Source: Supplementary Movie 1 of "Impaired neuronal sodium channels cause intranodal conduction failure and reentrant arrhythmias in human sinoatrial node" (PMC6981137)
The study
The authors optically map coronary-perfused sinoatrial node (SAN) preparations from explanted human hearts, block neuronal and cardiac sodium channels with tetrodotoxin (TTX), and test what these channels do in pacemaking and conduction.

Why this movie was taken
It accompanies a figure on activity after 3.3 Hz atrial pacing during 1 µM TTX, and covers one post-pacing beat (beat 1). The tissue is stained with the near-infrared voltage dye di-4-ANBDQBS. Top: field of view of 100 × 100 pixels (resolution up to about 330 µm); blue is polarized, red depolarized myocardium (colour bar −80 to −35, labelled mV). Oval: SAN border. Labels: RAA, right atrial appendage; RA, right atrium; IVC, inferior vena cava. Coloured asterisks mark recording sites. Bottom: optical signals from these sites, apparently matched by colour; the vertical black line marks the current time, moving from about 1.94 to 2.5 s. No scale bar.

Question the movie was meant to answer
Where does depolarization appear during this beat, what path does it take, and which regions does it reach?

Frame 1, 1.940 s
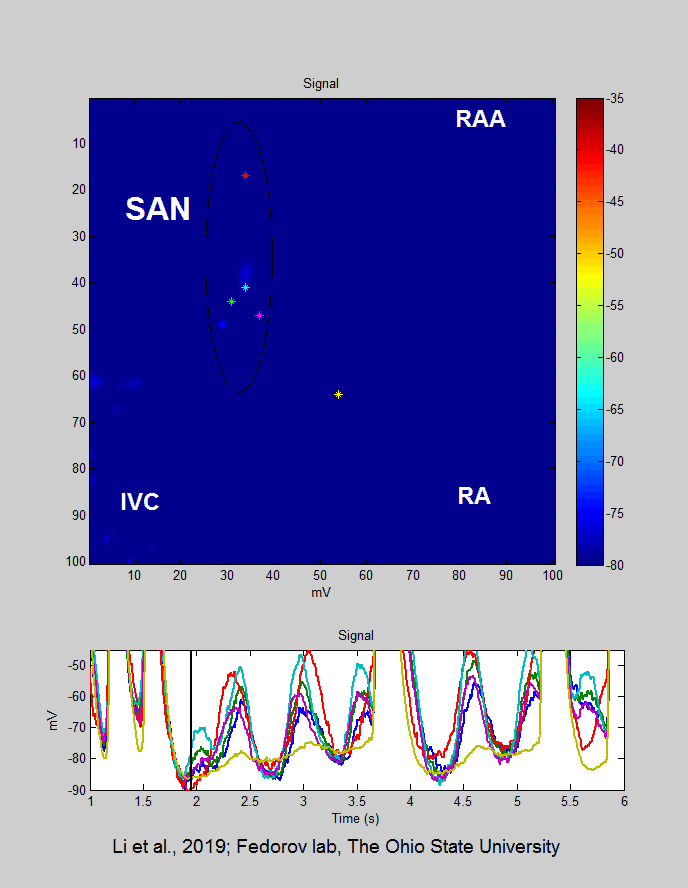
The human sinoatrial node (SAN) is a compartment of pacemaker cells embedded in right atrial muscle. Its cells depolarize spontaneously in diastole, driven by the funny current, calcium cycling and calcium channels. From other work, the node is partly insulated by fibrous and fatty tissue, and excitation leaves through a few sinoatrial conduction pathways, which must supply enough current to fire the much larger atrial mass. Sodium channels probably give this conduction its safety margin. Here 1 µM TTX should block the TTX-sensitive neuronal isoforms nearly completely and cardiac Nav1.5 only partly, while the preceding 3.3 Hz pacing adds overdrive stress. The test is whether the node still fires, and whether its beat travels and escapes.

At 1.94 s the tissue has just repolarized from the preceding large activation, and nearly all of it, nodal and atrial, sits at or below −80 on the display scale. The exception is a small patch in the central node, beside the central recording site, a few millivolts less negative. That is probably early diastolic depolarization in a pacemaker cluster, and this site's trace is already turning upward ahead of the others. The atrial site is still at rest. The weak specks near the IVC are scattered and could be noise.

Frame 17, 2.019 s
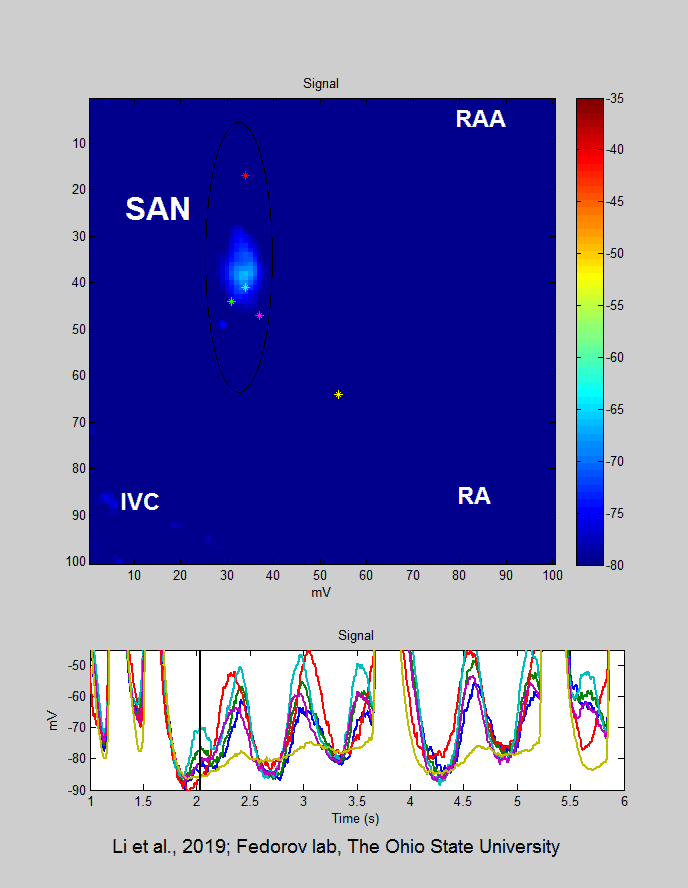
The central pacemaker cluster confirms itself as the leading site: it depolarizes while the rest of the node and the atrium stay near rest. Over about 80 ms its core climbs from about −77 to about −68 on the display scale, most of it early, and the trace at the central recording site has already flattened near −70. The depolarized area stays centred beside that site and lengthens along the node's long axis, more toward its upper end.

This is much slower than a sodium-driven atrial upstroke. It fits diastolic depolarization or a weak, calcium-dependent nodal response, blurred because each optical recording averages many cells and depths. The neighbouring nodal sites lag at about −77 or below, and the upper site has only begun to climb, from about −90 to about −86. Probably the cluster's current is draining into resting neighbours without bringing them to threshold, a mismatch that TTX could worsen, though there is no drug-free comparison here.

No exit into the atrium is visible. The IVC specks change position between frames, supporting noise.

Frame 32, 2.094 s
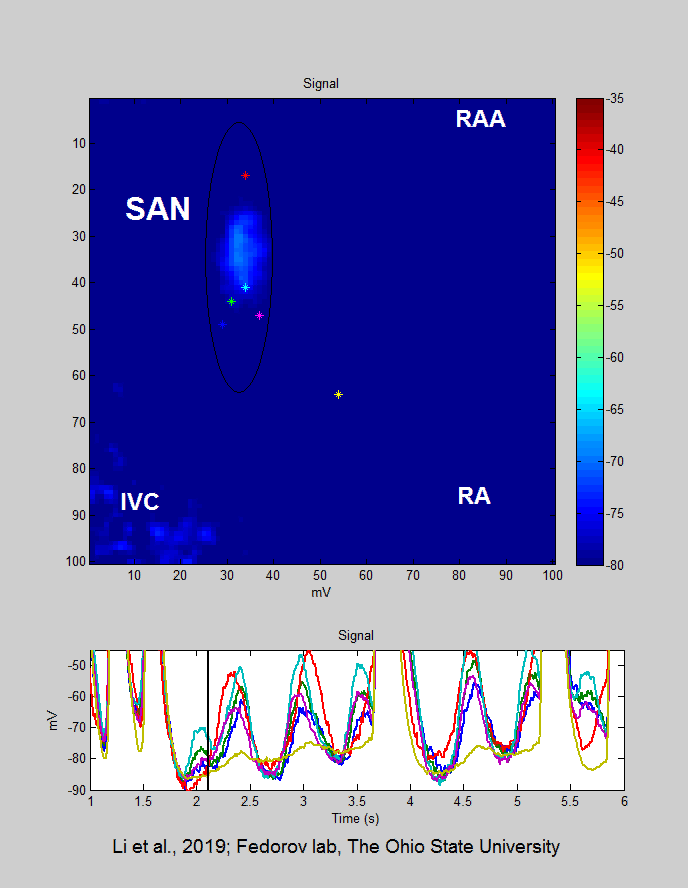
The central pacemaker cluster's first depolarization stalls, and nodal activity begins to leave it toward the upper node. The core slips from about −68 to about −70 on the display scale, and the central site's trace, flat near −70 since about 1.98 s, is turning down. The neighbouring medial site peaks only near −76 and the lower lateral site levels off near −80, so the central response stays small and its neighbours do not fire with it. Partial TTX block could be removing inward current that would have carried it further, but that is a guess.

Most of the displacement comes after about 2.06 s: the centre of activity moves roughly 1.5–2 mm up the node's long axis if the stated resolution applies, about 2–3 cm/s over the whole interval. This could be slow spread between weakly coupled pacemaker cells, or upper cells simply depolarizing later. It stays inside the SAN border, short of the upper recording site, where the trace is still near −84 and rising only slowly; the atrial site remains at rest.

The patches near the IVC have become more numerous, so random noise alone is less certain; they still form no coherent front connected to the node, and edge drift remains possible.

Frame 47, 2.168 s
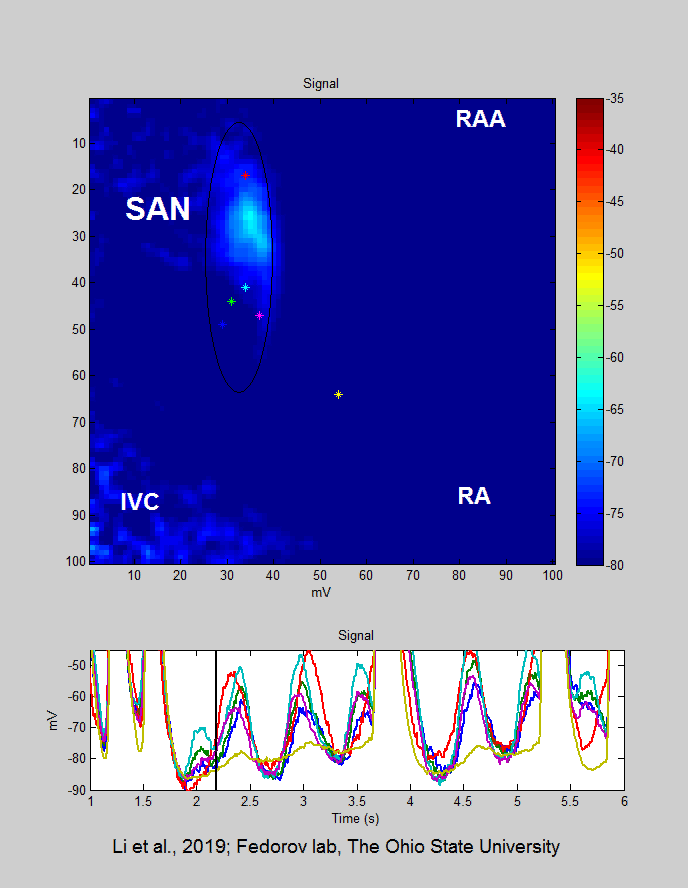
Excitation survives and regrows in a new place: pacemaker cells between the central and upper recording sites now lead. The core first lingers near −70 on the display scale, then from about 2.13 s strengthens to about −64, while the original central site sinks only to about −76 and stays partly depolarized.

The centre of activity moves about 1.8 mm up the long axis in 74 ms, roughly 2–3 cm/s if the stated resolution applies. That would suit weakly coupled, calcium-dependent nodal tissue with sodium current reduced, but a second cluster reaching its own threshold later would look similar. Regrowth favours active current over passive decay of the first response.

The upper site is now depolarizing, from about −84 to −75. A weak strip also starts down the node's lateral edge, the edge facing the mapped right atrial wall, and a faint rim crosses that border, possibly scattered light or electrotonic current; the atrial site stays near −83, so no exit is evident. Faint, patchy depolarization appears on the other, medial side of the upper node as well, only a few millivolts above rest. The IVC patches spread but remain disconnected.

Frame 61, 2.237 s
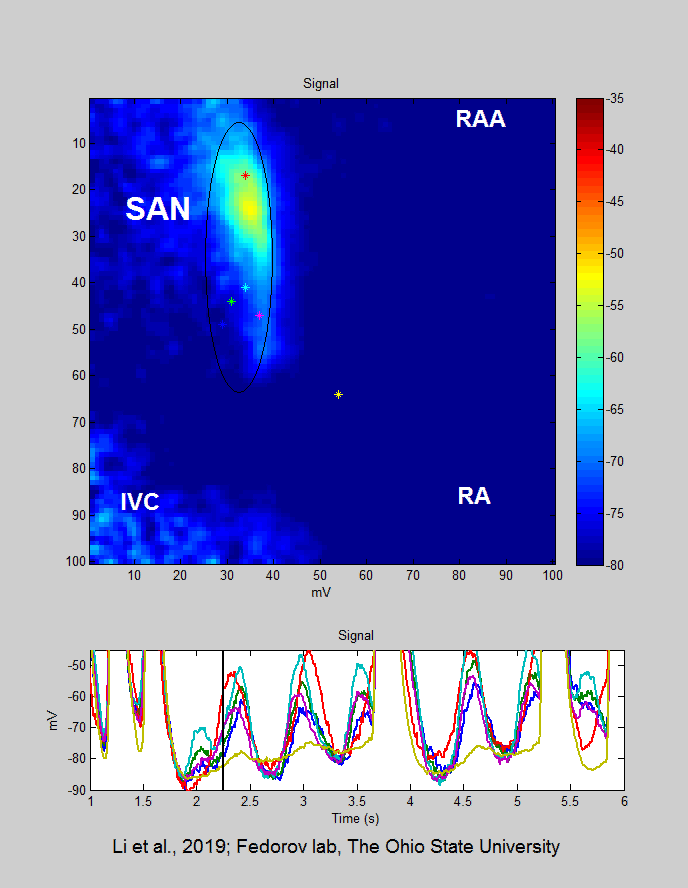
The upper pacemaker cluster now fires the strongest response so far and recruits the upper node. Its core rises from about −64 to about −53 on the display scale, and the upper recording site climbs to roughly −59, leading the other traces. At about 0.2 mV/ms this is still slow, as expected for a calcium-dependent upstroke averaged over many cells and depths. The centre of activity creeps only about 1–1.5 mm farther up.

A second limb of weaker depolarization (about −70 to −75) runs down the lateral edge of the node past the lower lateral site. Most of its lower length rises within about 25–30 ms, faster than the peak moves, so it may be a better-coupled strand or cells depolarizing in parallel. It bypasses the two medial sites below the centre, still near −79 to −80; the original cluster is only beginning to depolarize again, from about −76 to −73, perhaps after lingering inactivation.

Low-level signal crosses the upper, lateral and medial borders. On the lateral side it fades within 2–3 mm and the atrial site stays near −82, so electrotonic spread or light scatter is likelier than exit. On the medial, septal side it is patchier but reaches farther, near −76 next to the node and a little weaker beyond.

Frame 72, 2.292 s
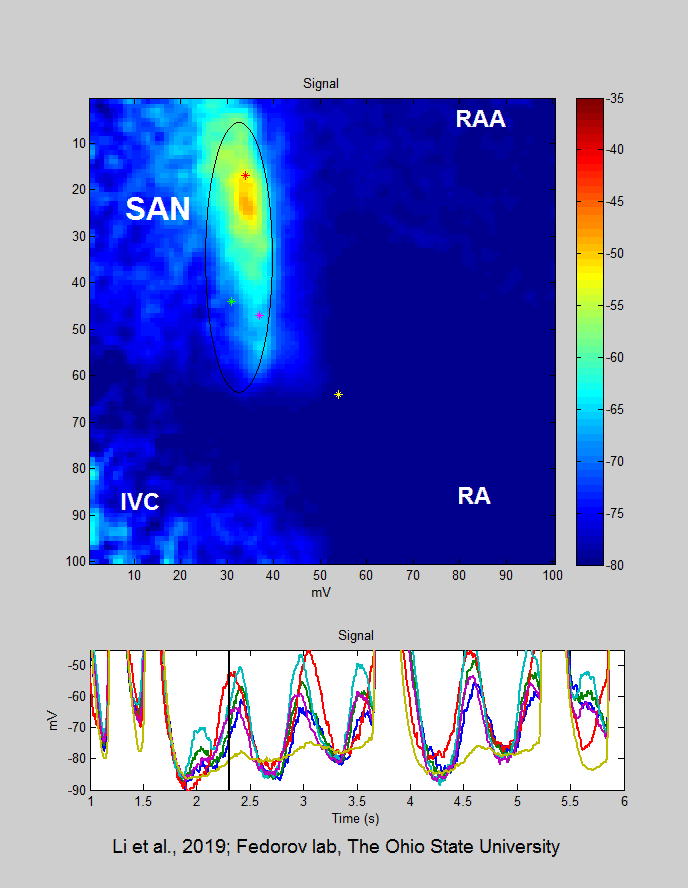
The upper pacemaker cluster nears its peak as the central node, which failed to sustain the first response, is drawn back into activity. The upper core climbs only a few millivolts, to about −49 on the display scale, and stays just below the upper recording site, whose trace is flattening near −53. Meanwhile the central site rises to about −63.

The lower node activates from its lateral edge inward: cells along that edge reached half of their rise at about 2.22–2.23 s, those on the midline only at about 2.28–2.29 s, and the two medial sites still lag near −70 and −73. That order fits return conduction through a better-coupled lateral strand, then slow transverse spread into cells that have recovered from the first response, though local depolarizations with their own timing could look the same.

Depolarization also passes the node's upper border, reaching about −59, and broadens over the medial side, where it lags the upper node and stays near −72 to −75. This could be nodal tissue beyond the drawn oval, electrotonic spread, scatter or the start of an exit, but no rapid atrial upstroke accompanies it. The lateral rim widens while fading with distance, and the atrial site stays near −80, so electrotonic spread or light scatter still explains it better than capture.

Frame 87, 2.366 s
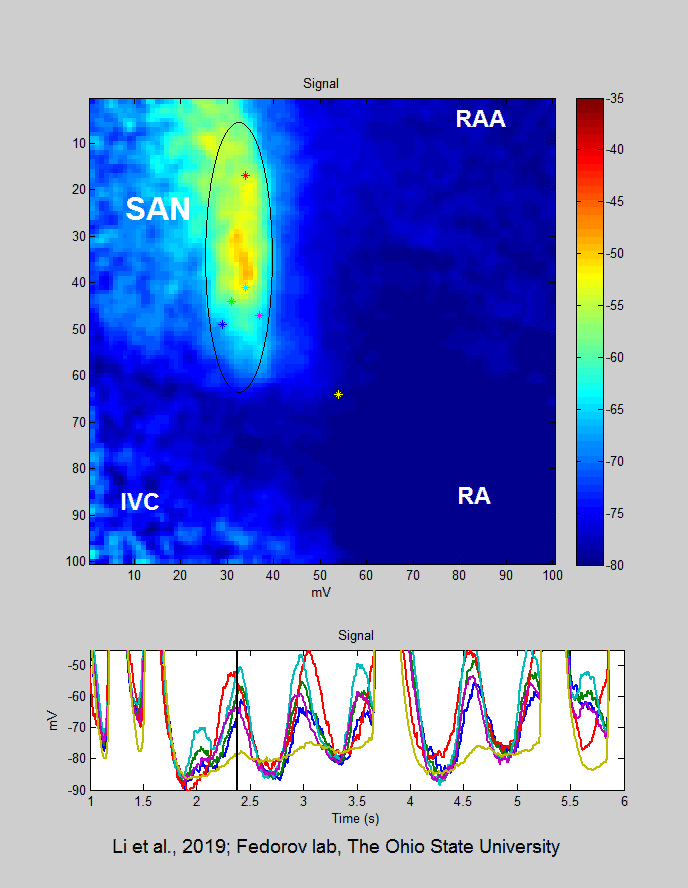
The central pacemaker cluster takes over as the strongest part of the beat, firing a second response larger than its first, while the upper cluster begins to repolarize. Cells just above the central site rise from the low −60s to about −50 on the display scale, and its trace reaches the low −50s, against about −70 the first time. The upper site has passed its peak.

The maximum does not slide smoothly down the node: a separate focus emerges by about 2.33 s while the upper one still persists, then outgrows it. The shift, roughly 4–5 mm in 74 ms, would be about 6 cm/s if conducted, but delayed local firing fits too. The medial site just below the centre now overtakes the lower lateral site, so the lateral limb no longer leads there.

Depolarization beyond the upper border strengthens to about −54 on the medial side, and weaker signal now spreads over the medial tissue as far as the edge of the mapped field, from about −65 near the node to about −71. This is right atrial tissue on the septal side, yet its gradual rise, no steeper than the node's, argues against a captured atrial beat; nodal tissue beyond the oval, electrotonic current, scatter or motion could contribute. The atrial site on the lateral side gains only a few millivolts, to about −78, without an upstroke, so capture there still fails.

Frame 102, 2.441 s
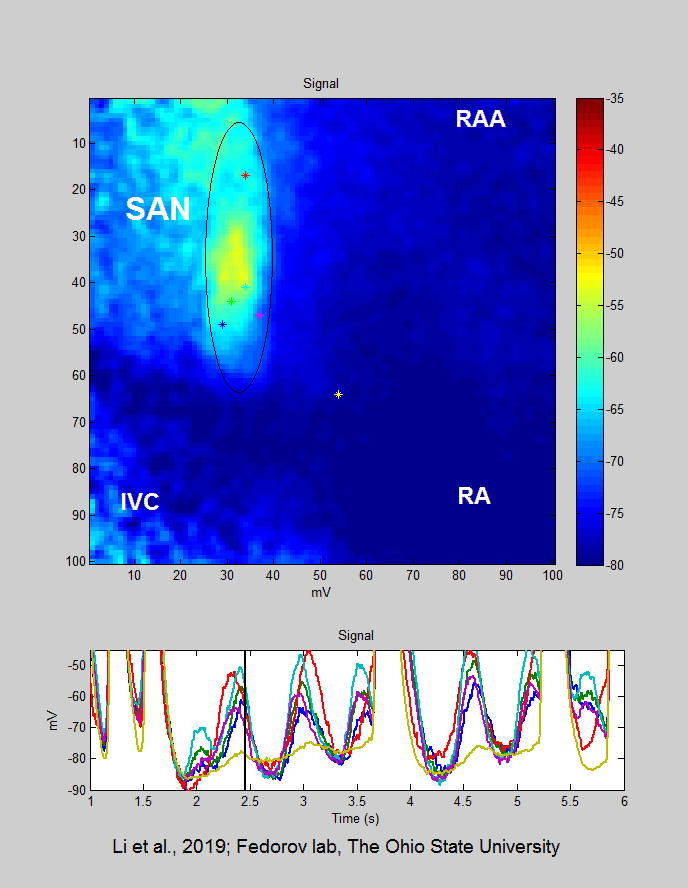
The central pacemaker cluster passes its peak and the beat starts to die out inside the node. Its core reaches the high −40s on the display scale near 2.39 s, then falls to about −54 by 2.44 s, while the upper site, which fired earlier, has already dropped to about −63. Inactivating calcium current and growing potassium current probably drive this repolarization.

The two medial sites below the centre, bypassed by the early lateral limb, depolarize last, peaking near −57 and −61 around 2.4 s as the lower lateral site is already falling. That order fits slow transverse spread across the node from the lateral and central cells, though local delayed firing remains possible.

The medial tissue outside the oval peaks at about 2.40 s, 10–20 ms after the central core, at about −65 near the node and −70 at the edge of the field. It makes no steep upstroke, so it looks like a weak follower of the node rather than captured atrium; in earlier work a septal block zone keeps nodal impulses from passing directly to the interatrial septum [PMC10760897].

The lateral atrial site peaks near −78 and flattens without an upstroke, a small hump that electrotonic current, scatter or drift could give. Its trace shows steep upstrokes later, first near 3.65 s, so the muscle can still fire; exit block is therefore likelier than an inexcitable atrium.

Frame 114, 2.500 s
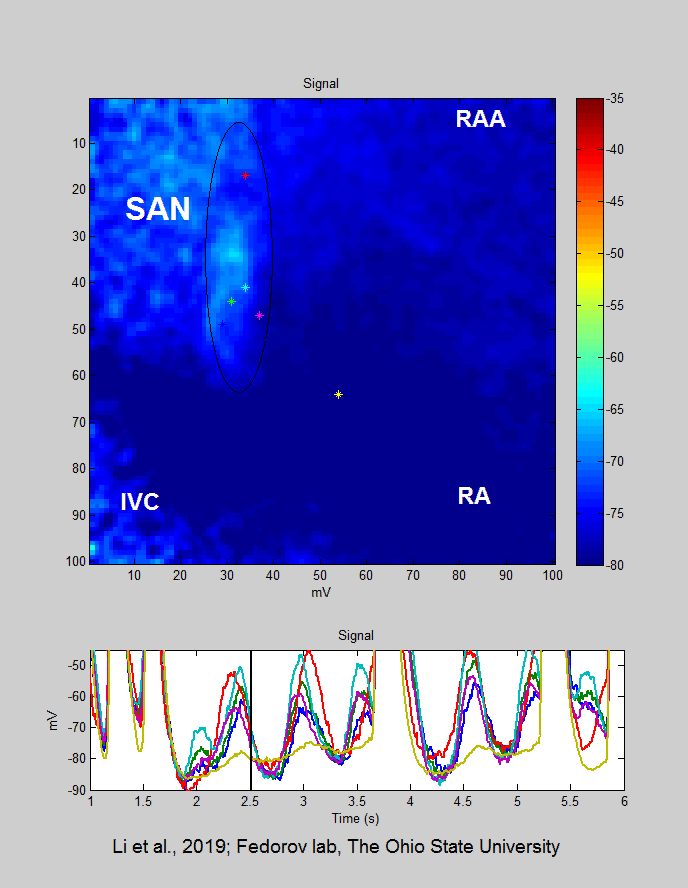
The node's beat ends inside the node as its pacemaker cells repolarize together. The central core, now mainly just above the central site, falls from about −54 to about −66 on the display scale in 60 ms. It fades in place, with no late front leaving the SAN border. The upper site is already below −70. The tissue just beyond the upper medial border fades with the node, whereas the wider medial field loses only about 4 mV and ends near −73, so part of its signal may be slow drift or motion. The IVC patches weaken too, without ever having linked to the node.

The lateral atrial site settles near −80, so its small hump never became capture. Excitation thus began centrally, moved up the node, returned down its lateral edge, reappeared centrally and died there. That suits one turn of slow intranodal reentry, but separate foci firing in turn remain possible; no third activation follows directly.

The traces show the node depolarizing again near 3.0 s, still without an atrial upstroke. Exit block thus probably outlasts this beat while automaticity continues. Reduced sodium current is a plausible cause, though the pacing stress cannot be separated here.

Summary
The human sinoatrial node drives the heart when its pacemaker cells depolarize in diastole, recruit weakly coupled neighbours and supply enough current to excite the atrium. In this beat, after pacing under TTX, the node fired but no atrial capture was seen. A central cluster depolarized first (1.94–2.05 s), reached only about −70 on the display scale at its recording site and faded. Activity shifted up the node at roughly 2–3 cm/s and regrew from about 2.13 s, and the upper cluster reached about −50 by 2.29 s. A weaker limb rose along the node's lateral edge at about 2.16–2.24 s, followed by the midline and then the medial lower node. The central cluster thus depolarized again, more strongly, peaking near 2.39 s. The medial sites below it peaked around 2.4 s, and the whole node was repolarizing by 2.50 s. Slow, calcium-dependent excitation probably carried the beat. TTX and overdrive pacing could each have weakened conduction, but the movie cannot separate them; in a computer model, heart-failure nodes showed exit block after atrial pacing with or without sodium current block [PMC10760897].

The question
Depolarization appears in the central node (1.94–2.02 s), moves to the upper node (2.06–2.29 s), extends down the lateral edge (2.16–2.29 s), and returns across the central and lower node toward the medial side (2.28–2.44 s). It reaches all nodal recording sites. Weaker, slow signal also passes the upper border and covers the medial, septal-side tissue (about −65 near the node to −70 at the field edge, near 2.40 s). The lateral atrial site shows only a small hump to about −78, without an upstroke, and the mapped RA and RAA show no propagating front. Captured beats in the study's other movie look quite different: the atrium there rises at 3 mV/ms or more and nearly the whole field depolarizes within about 50 ms.

The movie answers clearly where the beat starts and that the atrium is not captured. The path fits the authors' own description, micro-reentry from the centre to the superior node and back to the inferior node through longitudinal dissociation. The images alone do not exclude separate foci, or say how much of the medial signal is tissue depolarization rather than scatter or motion.

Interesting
1. The central site depolarizes twice, about 350 ms apart, with upper-node activity between. This could be one turn of slow reentry or two local responses. In earlier work, micro-reentry inside the node was linked to intranodal fibrotic strands and to exit block [PMC4325882]. Confidence: high for the sequence, low to moderate for mechanism. Test: map at several depths and make a small lesion in the lateral limb.

2. The lower node activates from lateral to medial: half-rise at about 2.22–2.23 s on the lateral edge, 2.28–2.29 s on the midline and 2.31–2.32 s on the medial edge, while the limb itself rises almost at once along its lower length. The limb could be a better-coupled strand feeding slow transverse conduction, or cells depolarizing in parallel. Confidence: high for the order, moderate to low for cause. Test: pace each end, then stain the mapped tissue for connexins, Nav isoforms and fibrosis.

3. In the traces, nodal peaks near 2.4 and 3.0 s lack atrial upstrokes, but one follows the peak near 3.55 s; later, the peak near 4.6 s fails and upstrokes come near 5.2 and 5.85 s. Exit block may ease as overdrive wears off. In the study's other movie, still later atrial beats appear first lateral to the lower node, which the authors attribute to exit through an inferior lateral pathway, with return through an inferior medial one. Confidence: moderate for the pattern, low for why the block eases. Test: map the 3.65 and 5.2 s upstrokes for the same breakthrough site, with and without pacing and TTX.

